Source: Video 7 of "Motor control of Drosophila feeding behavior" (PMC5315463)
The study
The authors map the muscles and motoneurons of the adult Drosophila proboscis (the feeding organ, whose parts are the rostrum, haustellum and labella). They use Gal4 lines to switch small sets of neurons on or off in living flies and film what the proboscis does.

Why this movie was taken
It tests one Gal4 line, GMR26A01, by light activation, alongside a heat activation test (TrpA1) of the same line. The fly is GMR26A01 > Chrimson: the neurons of this line carry Chrimson, a red-shifted channelrhodopsin that activates them in red light. Chrimson flies were raised on food with all-trans retinal, mounted on a glass coverslip and filmed in a dark room. One fly is seen from the side, in a single panel. The order is control light (475 nm, blue), activation light (633 nm, red), then control light again; the picture colour is the illumination, not a fluorescent marker. The caption mentions no sucrose stimulus. Recordings were made at 25 or 50 frames/s; the rate and playback speed of this file, and a scale, are not given.

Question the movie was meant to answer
Does the posture or movement of the proboscis change when the light goes from blue to red and back, and if so, which part moves, how and when?

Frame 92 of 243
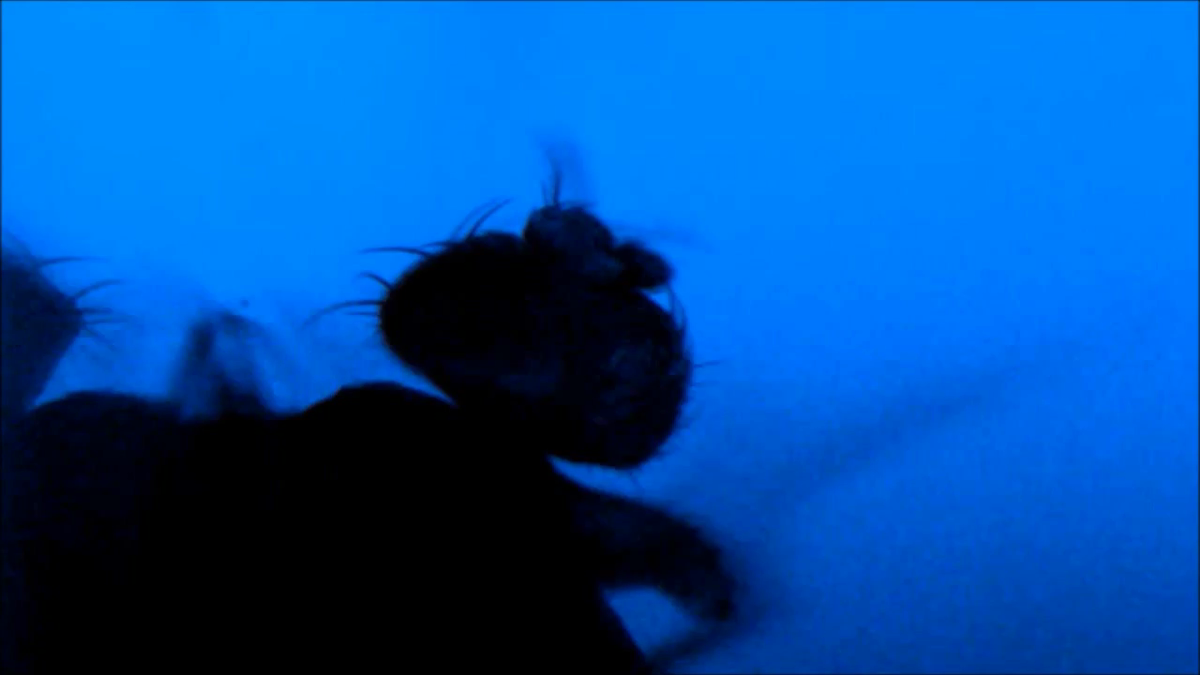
The fly's proboscis is a jointed, muscle-driven feeding organ: the rostrum attaches to the head, the haustellum hinges on it, and the labella sit at the tip. From other work, each joint is moved by a few muscles whose motoneurons lie in the subesophageal zone; at rest the rostrum is drawn into the head capsule and the haustellum is folded up against it (PMC7316511). Sugar taste normally recruits these motoneurons in sequence, so the rostrum swings out, the haustellum unfolds and the labella spread, before the organ retracts. With no sucrose mentioned here, the test bypasses taste: red light should depolarise the GMR26A01 neurons through Chrimson, and whichever segment moves will hint at which muscles they drive, directly or through upstream circuits.

In this blue control light the proboscis appears to be at rest. The head is tilted back, antennae uppermost, and no rostrum or haustellum projects beyond the bristled lower margin of the head. The thick limb segment just below, separated from the head by a clear gap, is probably the coxa of a foreleg. The backlit silhouette hides how the folded segments lie. The Chrimson neurons are presumably little driven now, although Chrimson retains some blue sensitivity, so this is a low-activation baseline rather than proof of silence.

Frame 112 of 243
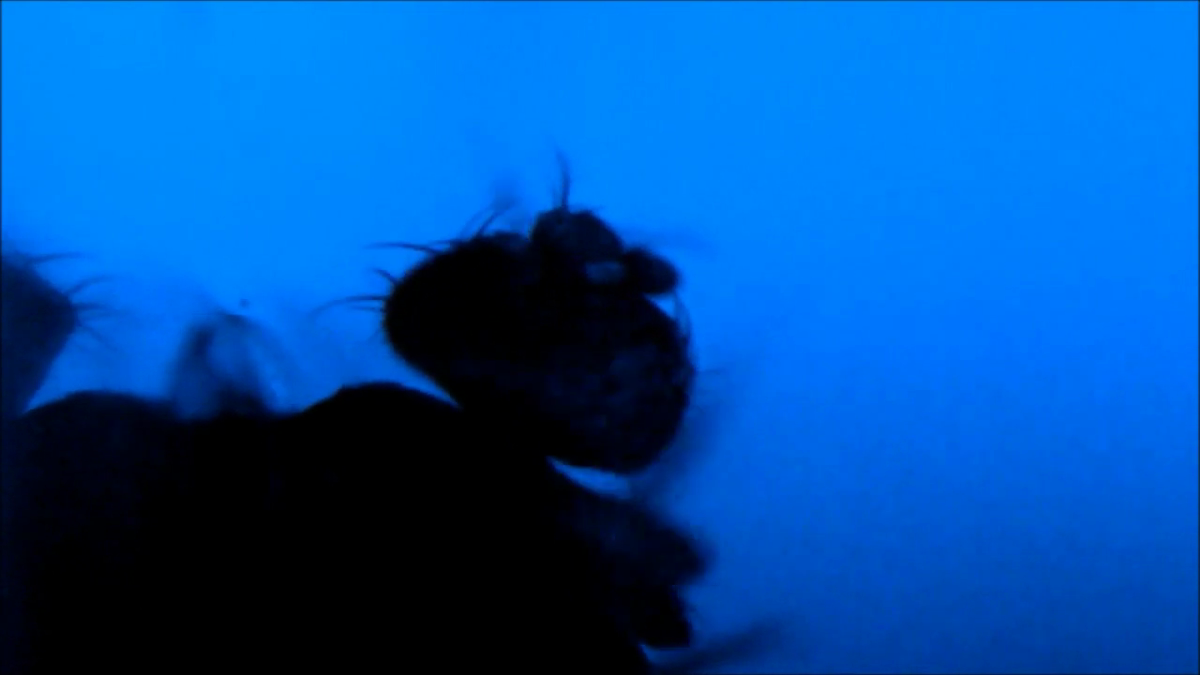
The fly is moving its forelegs in control light, while the proboscis gives no sustained response. One foreleg shows its full chain: a thick coxa from the front of the thorax, then a femur, tibia and tarsus that stretch forward, bend and are drawn in again.

A blunt, thick segment also comes up against the underside of the head, disappears, returns, drops clear, rises once more and finally drops again. In the raised position it hides the lower head margin and resembles an extending proboscis. Yet when it drops it lies beside the first coxa, runs back to the thorax in the same way, and leaves the head outline intact across a clear gap. It is therefore probably the coxa of the other foreleg, at times with the femur folded back on it, since a narrow gap and a loop show near its tip. The silhouettes overlap, so brief proboscis movements cannot be excluded.

Repeated leg movement without red light probably reflects ongoing leg motor activity, such as struggling or grooming attempts by a restrained fly. The fly is thus awake and motile, and later limb movement alone would be weak evidence for Chrimson activation; a clear test needs a segment visibly joined to the head.

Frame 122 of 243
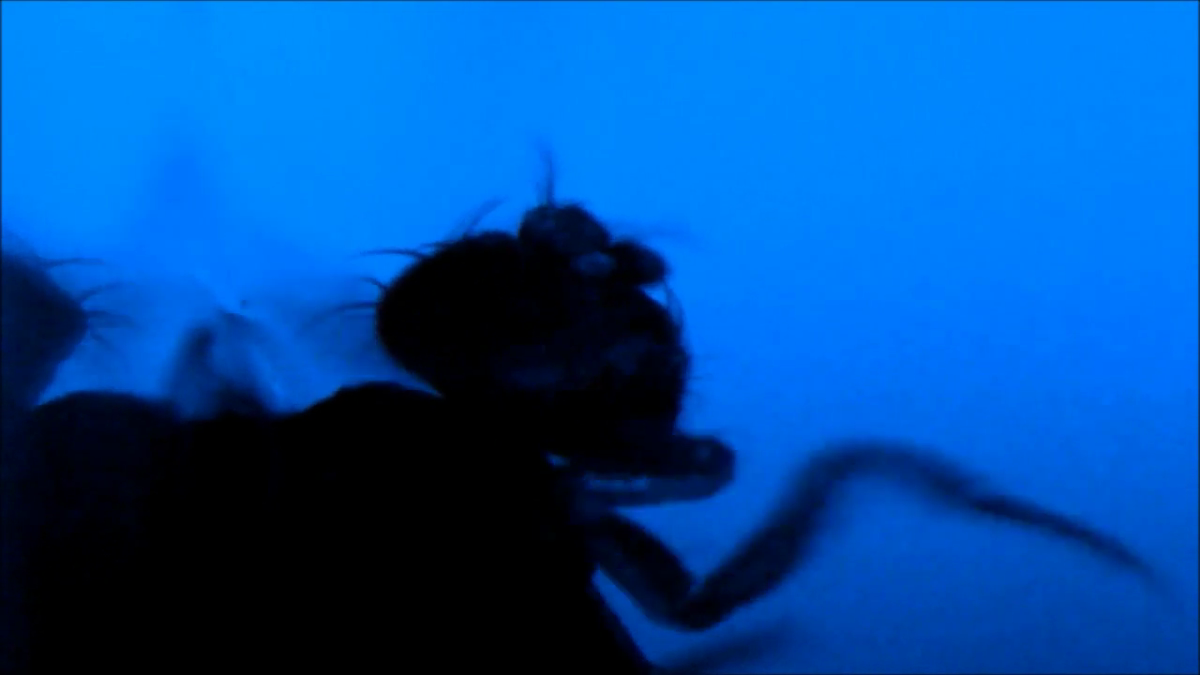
The fly keeps up vigorous leg movement in control light, with no clear change in proboscis posture. One foreleg swings its tibia and tarsus out, bends and sweeps upward, while the thick base of its neighbour is repeatedly raised under the head and dropped.

That blunt segment again behaves as a foreleg. At times a thin, fast-moving distal part appears near its tip. When it rests against the head, as now, it is doubled back on itself with a narrow gap inside, probably a coxa with its femur folded along it. When it drops, the lower head margin is again bare and separate. A rostrum lifted with the haustellum folded back could look similar for a moment, but it would not leave the head outline complete on each drop, so a lift is unlikely.

A blurred, bent limb also rises over the thorax, as it did early in the control period, probably another leg. Several legs acting together fits struggling or grooming driven by thoracic leg circuits, without needing Chrimson activation.

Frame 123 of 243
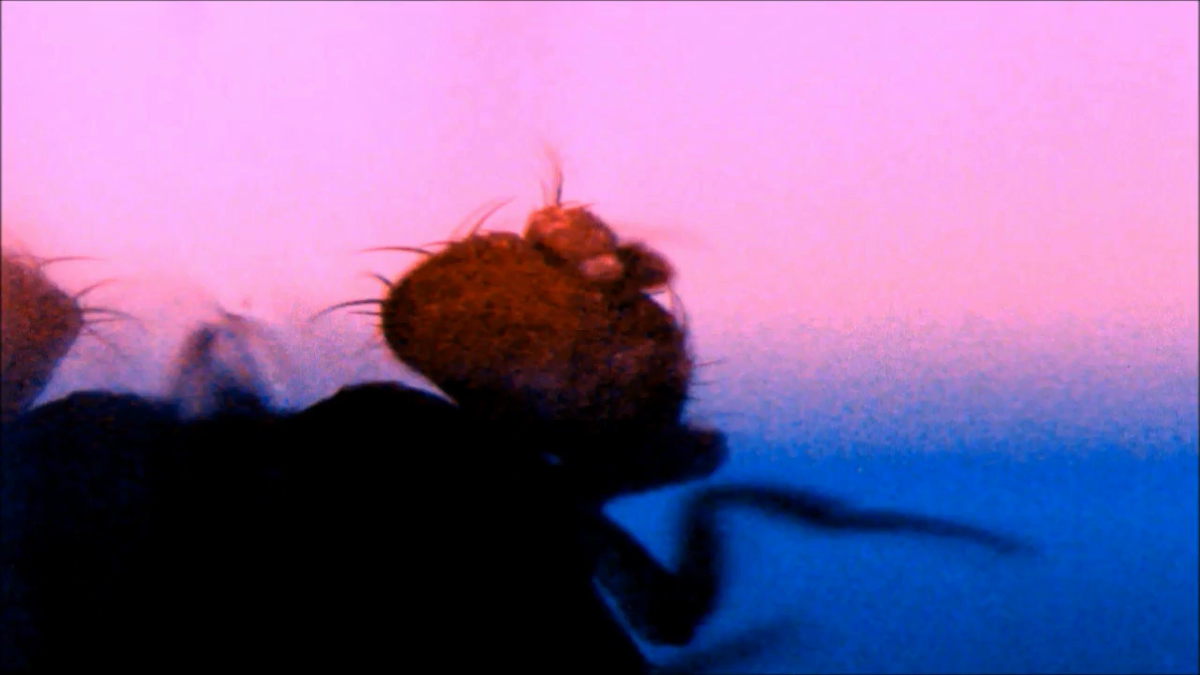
The red light is just coming on, so the GMR26A01 neurons are at the start of Chrimson activation and no proboscis response can be assigned yet. The upper head is already lit red while the mouth region and legs still appear in blue light, probably because the camera recorded the frame row by row during the switch. Chrimson currents start within milliseconds in other preparations, but spiking, synaptic delay and muscle contraction need longer, so the region below the head probably still shows its pre-activation posture.

The raised fore coxa was already against the head in blue light and stays there, so its presence is not a red-light effect. The gap between it and the femur folded along it has closed and its tip has drawn back slightly, no more than in its earlier movements. The neighbouring foreleg lowers and pulls in its distal part, continuing the earlier leg activity. This is therefore the onset baseline for judging what follows.

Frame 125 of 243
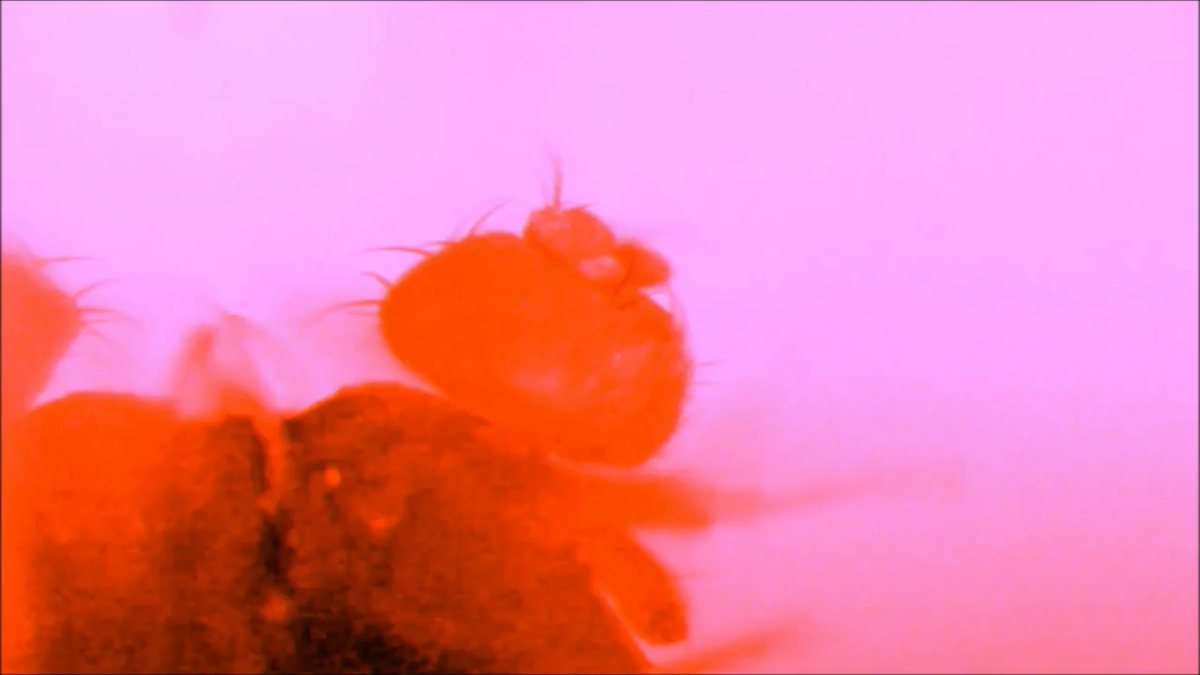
The GMR26A01 neurons are now presumably being driven by Chrimson, with red light reaching the whole fly, but the proboscis has not visibly responded. The head's lower margin is smooth and rounded, with no rostrum or haustellum projecting from it. This is the first fully red view, so the muscles may not have had time to respond, and a lack of movement here says little about what the line controls.

The raised fore coxa has dropped from the head and now lies across a narrow gap, its base running back to the front of the thorax, with the other fore coxa below it. Nothing about it is joined to the head, which further rules out a lifted rostrum. A faint, blurred extension runs forward near its tip and could be the distal part of either foreleg, which is hard to follow in the bright exposure. This drop matches the leg movements in blue light, so it is probably ongoing leg activity rather than a Chrimson effect.

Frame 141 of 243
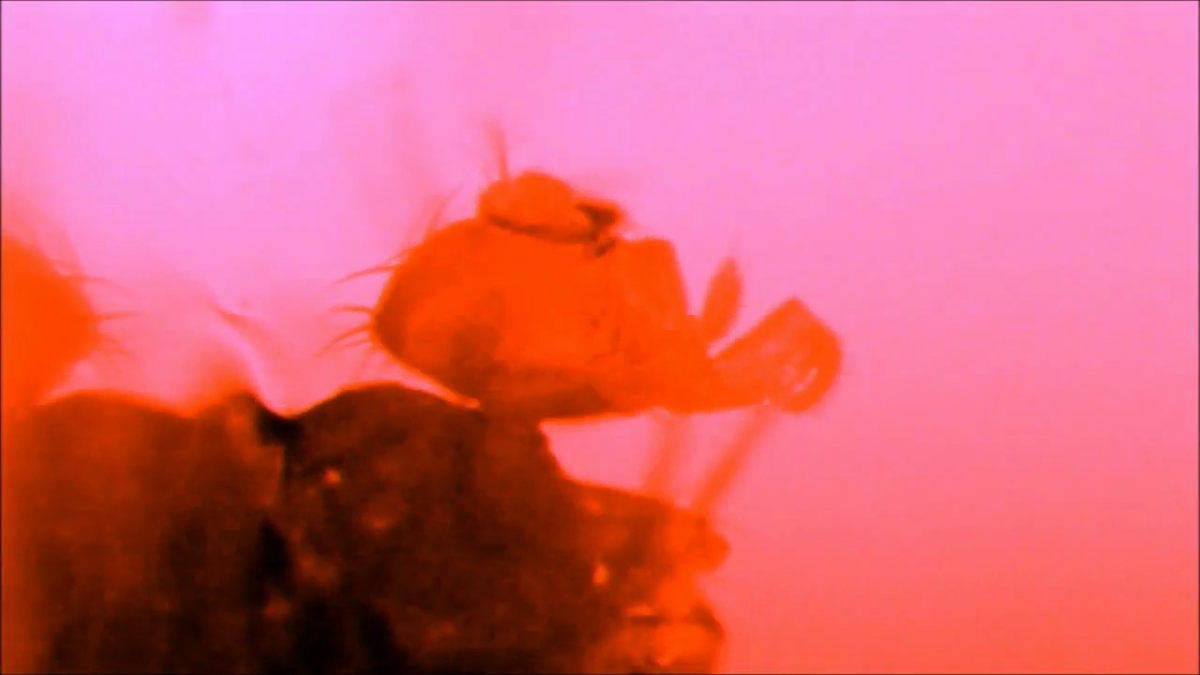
Under red light the fly now extends its proboscis and holds it out, as expected if the Chrimson-driven GMR26A01 neurons recruit proboscis muscles. The head starts to tip back by about 5 degrees while the mouth is still closed, then tips roughly 12 degrees more. A bulge first breaks the lower face at the fifth distinct image after the switch. The rostrum then swings out quickly, carrying the leaf-shaped maxillary palp, with the haustellum and labella still pressed against the palp.

The haustellum follows only part way: a gap opens between it and the palp and reaches about 40 degrees, with the distal part still angled upward. In a wild-type, sugar-evoked extension from the same study this angle opens to nearly 90 degrees, so haustellum extension is incomplete here. Sustained posture suggests continued muscle drive rather than the rapid extend-and-retract of a taste response. The short lag fits either motoneurons or upstream circuits and cannot separate them.

A foreleg raises its femur from the tip of its coxa, and its tibia and tarsus swing up past the face. That leg lowers while the proboscis stays out, so it is not propping it, although leg tips later reach up beneath it. A spontaneous extension remains possible; only reversal when the red light goes off would weaken it.

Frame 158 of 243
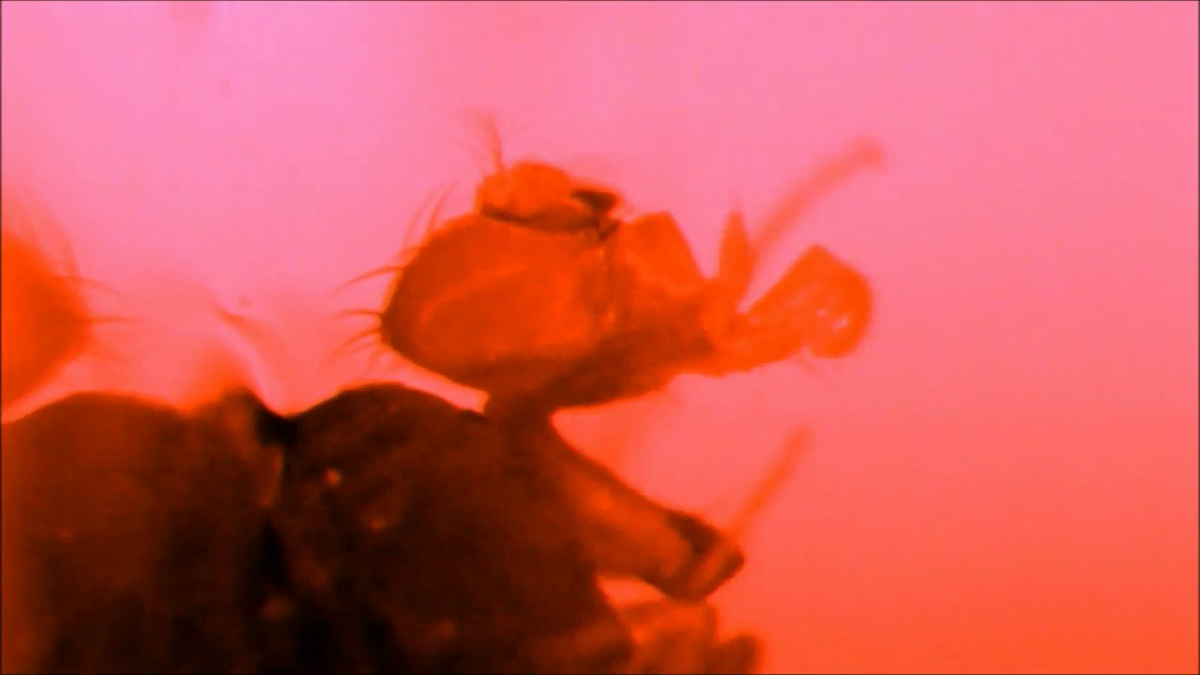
The fly holds its proboscis out throughout continued red light, so the muscles that protract the rostrum are probably under steady drive from the Chrimson-activated GMR26A01 neurons, directly or through a circuit. There is no retraction or pumping cycle. The rostrum and palp instead creep slightly forward and upward as the head tips back about 5 degrees more, much more slowly than the initial swing-out. This may be muscle tension settling toward a plateau, or simply a neck movement carrying the mouthparts along.

The haustellum opens at most a little further from the palp, from about 40 to 46 degrees, which is close to the measuring scatter. It therefore settles at a partly extended angle, with no clear labellar spreading. This strengthens the reading of a response dominated by rostrum protraction.

The legs remain active: one sweeps from behind the head across its near side until its tip passes beyond the palp. That leg now overlaps the rostrum and could nudge it, but the creep began before they overlapped. The proboscis holds its posture while the legs change theirs, so it is probably not held up by them.

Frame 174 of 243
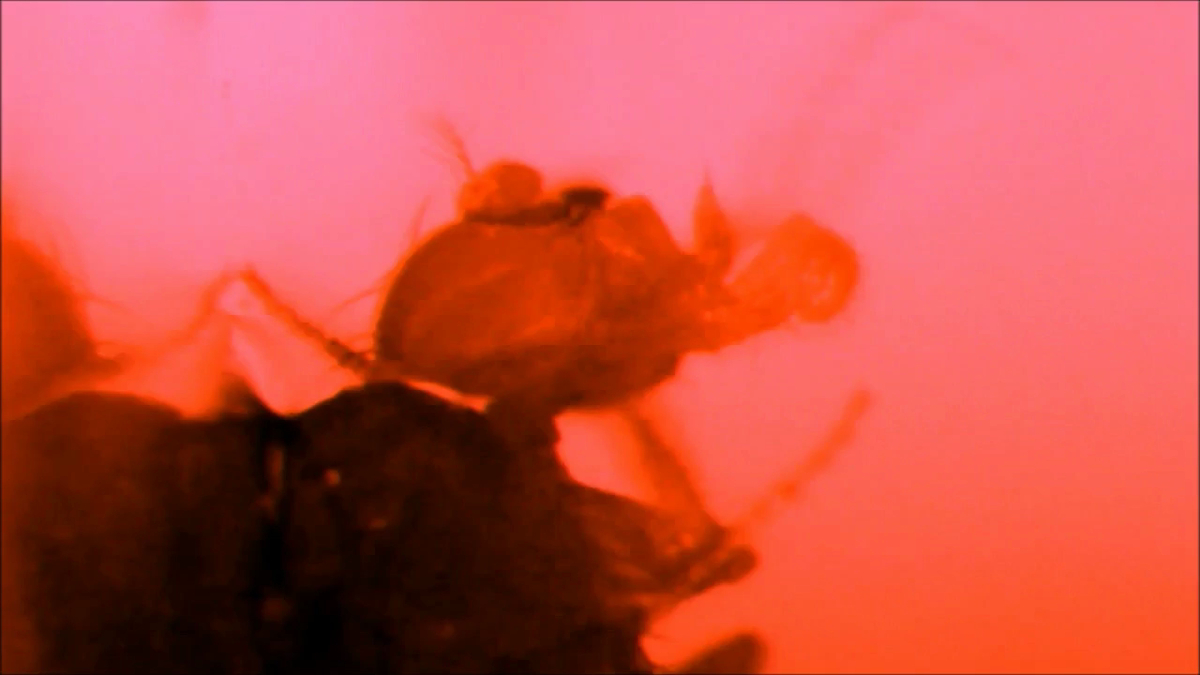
The fly keeps its proboscis extended through continued red light, so the rostrum protractors are probably still under steady drive, with no sign yet of retraction, fatigue or pumping. The haustellum keeps its upward angle on the rostrum, and the labella show no clear further spreading.

Late in the interval the head tips back: the antennae and palp shift rearward and the gap between head and thorax narrows. The mouthparts rise with it while keeping nearly the same spacing, so this is mainly neck movement, not further protraction. It comes as a bent leg appears over the thorax with its tip at the back of the head, so contact could contribute, as could neck motoneurons.

The legs repeatedly cross the face and reach past the labella. At the end, the dark strip along the lower head has gone, probably because an overlapping leg moved off, exposing the step from head to rostrum. The proboscis stays out, further weakening leg support as an explanation.

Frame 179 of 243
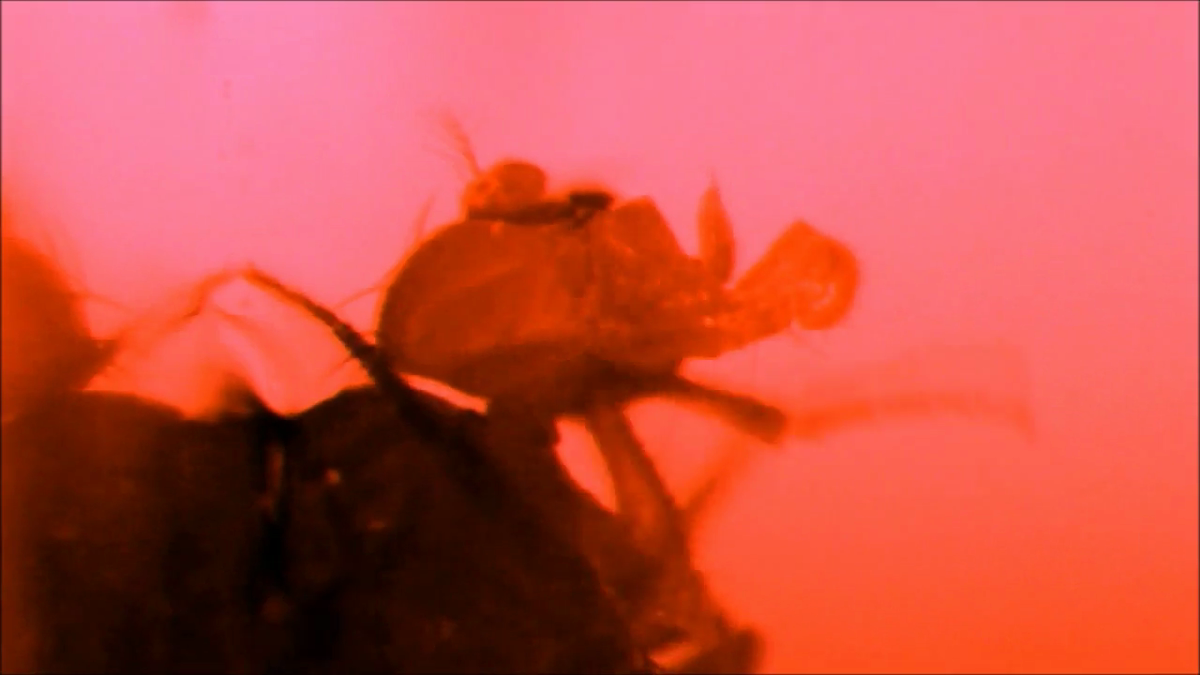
The fly still holds its proboscis out under red light, so the protraction drive attributed to Chrimson-activated GMR26A01 neurons appears to persist. The rostrum and palp barely shift relative to the head, and the haustellum stays angled upward without unfolding further. The labella look crisper only because a blurred leg has left them, so this is not evidence of spreading. The backward head tilt has also stopped growing.

The legs do nearly all the moving. One foreleg straightens beneath the head, another limb sweeps its distal segments far forward, and by the end a dark segment lies just under the head with its blurred tarsus reaching past the labella. The mouthparts keep their posture throughout, so leg and proboscis movements are not locked together, consistent with separate motor control.

The leg behind the head now appears to continue across the thorax, so what I called its tip may not be its end; contact with the head remains possible.

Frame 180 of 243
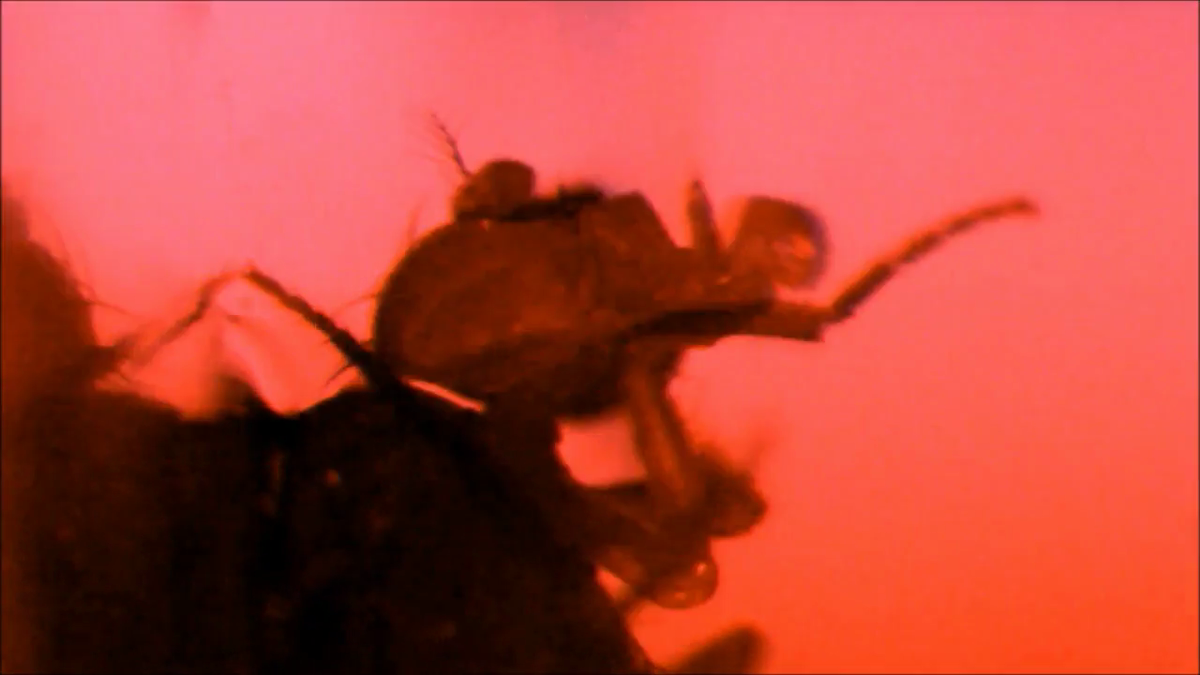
The fly still holds its rostrum out in red light, so the drive attributed to the Chrimson-activated GMR26A01 neurons probably continues, but the distal proboscis has changed posture. The haustellum and labella sit closer to the palp and point more steeply upward, the angle between them and the palp falling by roughly 10 to 15 degrees, while the head tips back only about 3 degrees. The haustellum has therefore probably flexed further on the rostrum, rather than unfolding. The palp looks narrower, so some twisting toward or away from the viewer could add to this.

A foreleg now lies along the underside of the rostrum, its tarsus reaching past the labella. It could be pushing the distal part up, so this flexion cannot be assigned to haustellum muscles. The other foreleg is bent beneath the head.

The legs, mouthparts and brightness all change in a single step. Footage may be missing here, or the red light may already be going off during this exposure, since the dimming is stronger toward the top of the view, unlike the even, gradual dimming before it. Either way, the speed and order of these movements cannot be judged.

